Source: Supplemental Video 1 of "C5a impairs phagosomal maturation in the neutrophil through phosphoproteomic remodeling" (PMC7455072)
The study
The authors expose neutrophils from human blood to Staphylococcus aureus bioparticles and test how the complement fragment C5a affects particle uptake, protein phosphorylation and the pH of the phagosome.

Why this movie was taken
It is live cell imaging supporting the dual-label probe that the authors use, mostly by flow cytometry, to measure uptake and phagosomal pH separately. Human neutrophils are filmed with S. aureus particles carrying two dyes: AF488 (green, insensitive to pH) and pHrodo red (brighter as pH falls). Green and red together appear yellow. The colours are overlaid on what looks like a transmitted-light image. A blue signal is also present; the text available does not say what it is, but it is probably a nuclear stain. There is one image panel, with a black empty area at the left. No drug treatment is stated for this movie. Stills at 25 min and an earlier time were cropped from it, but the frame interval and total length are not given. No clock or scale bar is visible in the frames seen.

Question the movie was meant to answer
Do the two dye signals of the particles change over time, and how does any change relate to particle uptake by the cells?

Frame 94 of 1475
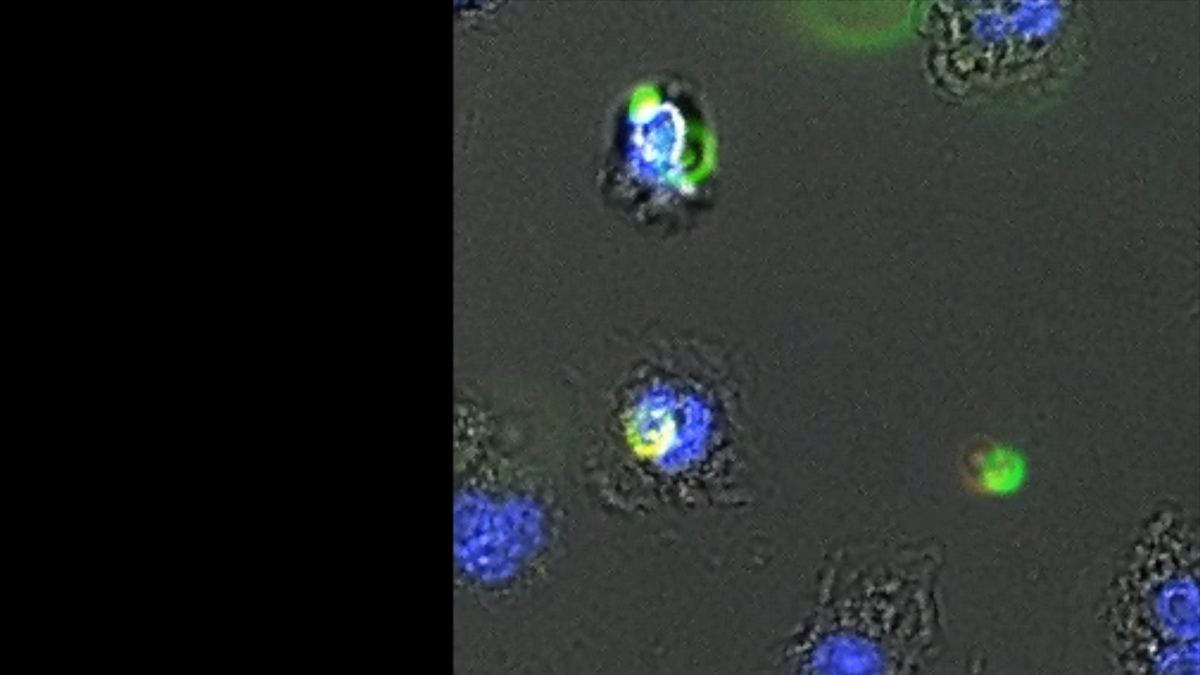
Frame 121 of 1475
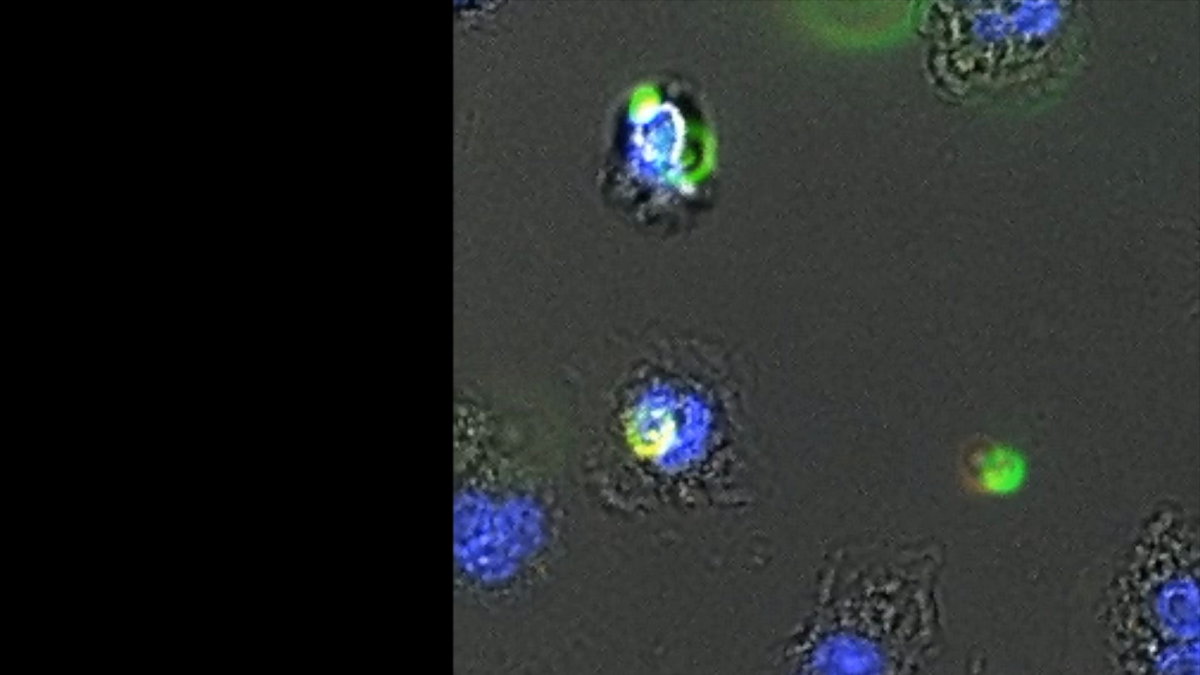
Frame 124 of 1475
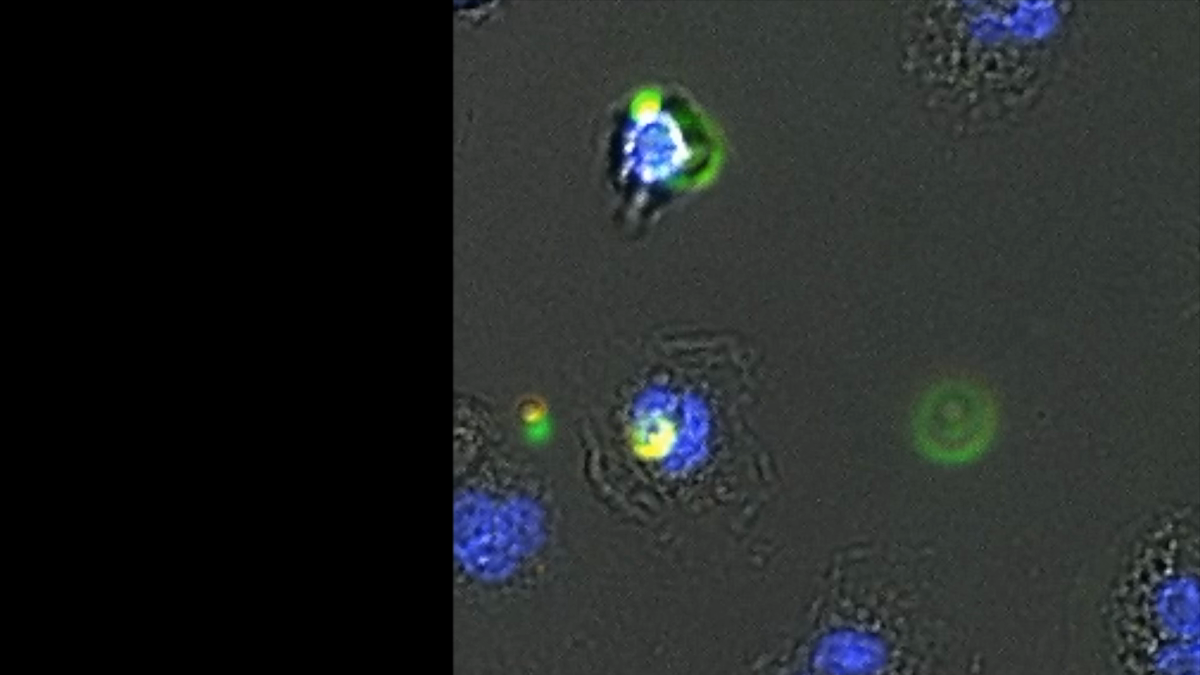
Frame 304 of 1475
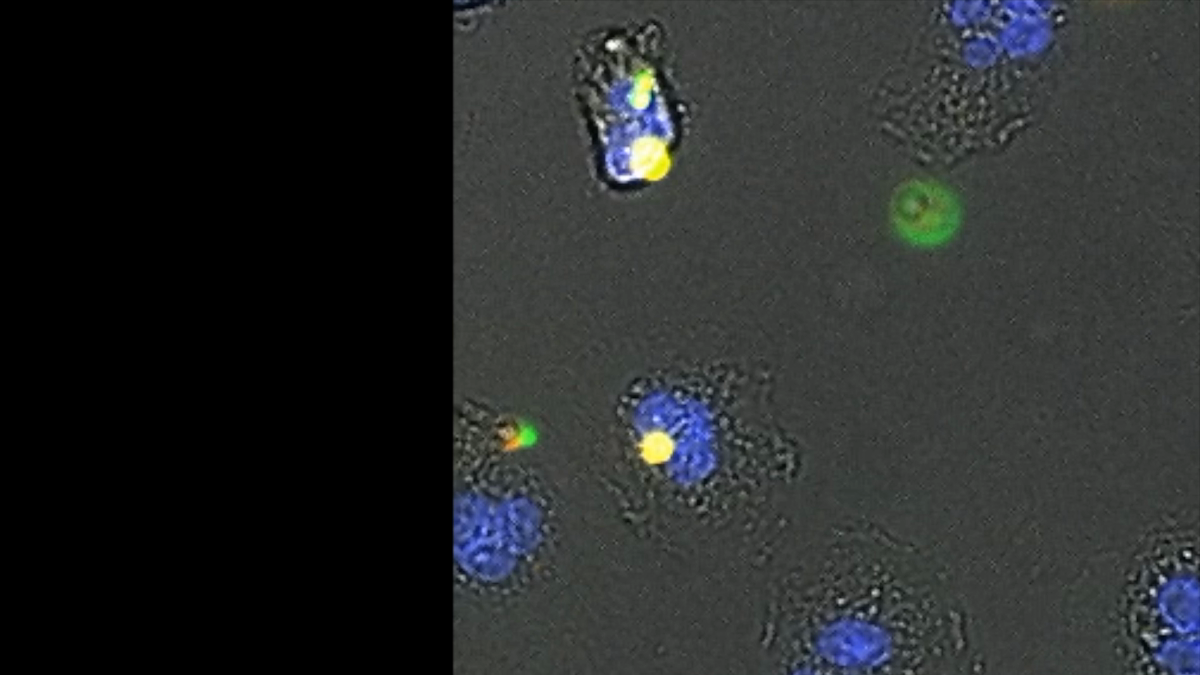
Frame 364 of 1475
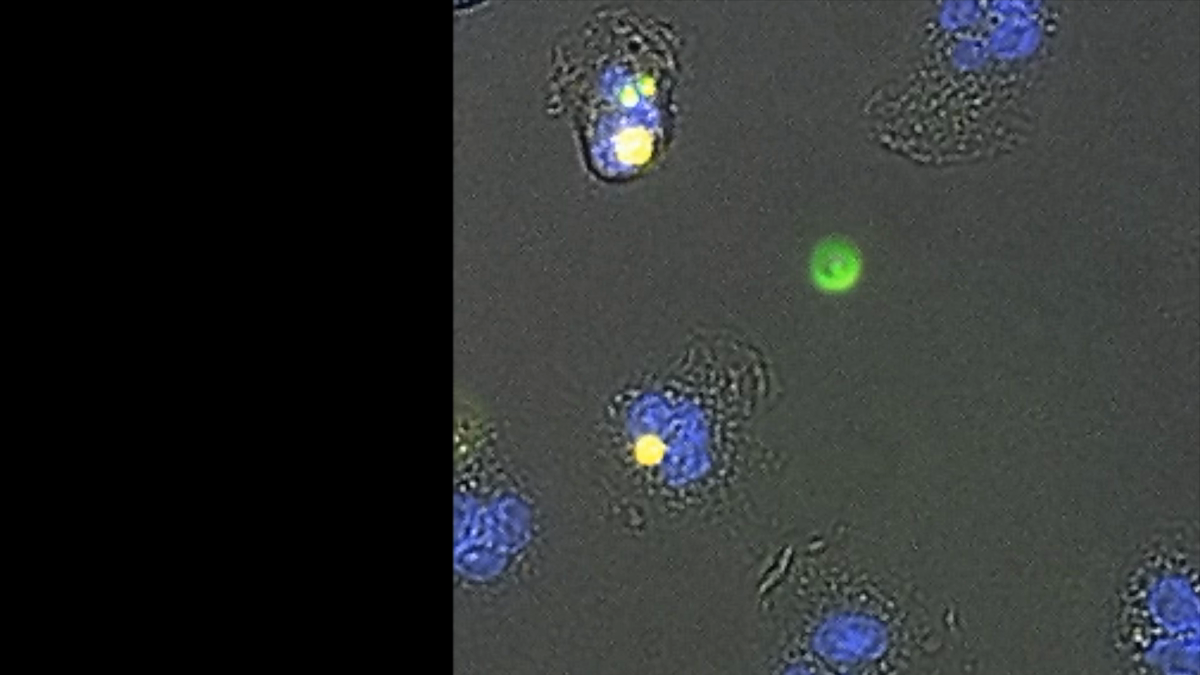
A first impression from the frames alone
One large cargo gains pHrodo like a switch after a lag, while its neighbours in the same cell gain it slowly. The large cargo stays at about 0.3 pHrodo/AF488 (display units), like most early free particles, until about frame 154. It reaches parity by about 304, while the small cargoes rise more gradually and unequally. Phagosomes in one cytoplasm share signalling and proton supply, so different timing points to control at each phagosome. Candidates are time of sealing, or a local balance between V-ATPase and NADPH oxidase that tips once oxidase activity falls. Clump size, focus and saturation are ordinary alternatives.

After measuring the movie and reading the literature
Bacterial clump turns yellow as its blur shrinks
In one human neutrophil, a large bacterial clump stayed green and blurred, then brightened in an acid-sensing dye over a few minutes as it shrank to a sharp spot, but the film cannot show whether late uptake or separate control of that compartment set the timing.

The tests that would settle cause cannot be run here: nothing marks phagosome sealing, pH is uncalibrated, and no inhibitor was used in this movie. What follows concerns one clump in one human neutrophil.

Seen: the clump on the cell's flank begins as a broad green ring, out of focus, and becomes a compact yellow spot. Its pHrodo/AF488 ratio, on unclipped pixels, goes from 0.15-0.30 over frames 34-124 to 0.43 at 154, 0.90 at 244 and 1.02 at 304, and the values are stable to mask choice. Red flux grows about fourfold from 154 to 244, although green also varies about twofold. By frame 304 half the pixels are clipped, so parity is partly a ceiling.

How abrupt is it? The two measures disagree. The blue-subtracted ratio gives an early onset and a rise about five images wide. Raw red/green stays flat to frame 124 and then rises within two to three images. A single-image step fits poorly, but a fast switch is not excluded. The small cargo reaches parity later, near frame 544, yet it is two particles, and the two cargoes overlap over frames 94-184. The other cell's large cargo rises gradually, so the lagged shape is seen in 1 of 2.

Is it a display effect? Eight of nine right-side free detections stay at 0.07-0.27 while the clump reaches parity, which argues against a whole-field step. Against that, detections at the left edge, beside another cell, climb from 0.36 to 0.81 without visible ingestion. Their identity is uncertain, but they show that ratio gain is not specific to this clump.

I favour late enclosure followed by ordinary acidification, at about 55%. The contraction of the ring fits the clump being drawn in, but it could be simple refocusing, and the authors say no further ingestion occurred. Focus and clipping, a mixed clump, or local proton-pump/oxidase control remain open.

The source paper shows these cells in Supplemental Figure 7 C-E, green at 5 minutes and yellow at 10. Those stills resemble frames 154 and 364, which sits badly with one image per minute, so times are approximate. I found no per-phagosome trace in the text, figures and supplements I opened.

The nearest paper I opened, PMC9512794, already reports a neutral standby, rapid acidification and differing rates among phagosomes of one macrophage. What remains is a single, uncalibrated neutrophil example, of low interest.

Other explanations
1. Focus, channel offset and clipping create most of the apparent jump (about 20%). For: focus changes with it; green flux varies about twofold; the left-edge detections also rise. Against: early right-side free particles differ little by brightness class, used as a focus proxy (bright 0.27, n=6; dim 0.22, n=11); unclipped pixels reach 0.90 at 244. No single free particle was tracked through focus.
2. Mixed clump, red-rich part coming into view (about 15%). For: later free detections have median 0.51 when unclipped (46 detections, not independent particles) and some exceed 1. Against: red flux rises through seven images (64-244), and the ratio then persists.
3. Local proton-pump/NADPH-oxidase balance in an already sealed phagosome (about 10%). For: reviews describe oxidase-linked proton consumption and reduced pump delivery in neutrophils (PMC7829662); the fast raw R/G rise allows it. Against: no evidence here measures sealing, oxidase or pump.

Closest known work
Nearest: PMC9512794 (opened). Same: pHrodo/reference ratio on single phagosomes; neutral standby, rapid acidification over a few minutes, plateau; sigmoid in 31 of 42; rates vary among phagosomes of the same cell, called autonomous. Differs: RAW264.7 macrophages and IgG beads. Left as new: at most one uncalibrated example in a human neutrophil with S. aureus particles.
PMC2699028 (opened): separates uptake from acidification with an antibody quench; all individual beads change abruptly, acidification 3-4 min; epithelial cells.
PMC5564471 (opened): neutrophil phagosome ratiometry; inter-vacuolar variation; warns about saturated pixels and incomplete engulfment; Candida.
PMC10952784 (opened) and PMC7829662 (opened): reviews; weak or delayed neutrophil acidification, oxidase effects, unsealed phagosomes as a limitation.
PMC9302974 (opened): stochastic phagosome acidification in macrophages.

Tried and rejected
My first draft said 'not a switch', 'green roughly constant' and 'free green particles unchanged'. Rechecking narrowed all three: raw R/G allows a rise within two images, green varies about twofold, and my free-particle control had selected the right side; the left-edge detections rise. A one-image step: worst of the fits except against the sigmoid on the short 34-244 excess-ratio series, where the sigmoid is over-parameterised (AICc -21.5 versus hinge -32.8, line -30.0, step -13.4 in fact ranks last there too). Small-cargo blue-subtracted ratios over Hoechst and local-surround subtraction (values such as 6.45 and -0.14) were unreliable and not used. Absolute pH was not attempted on clipped, display-scaled video.

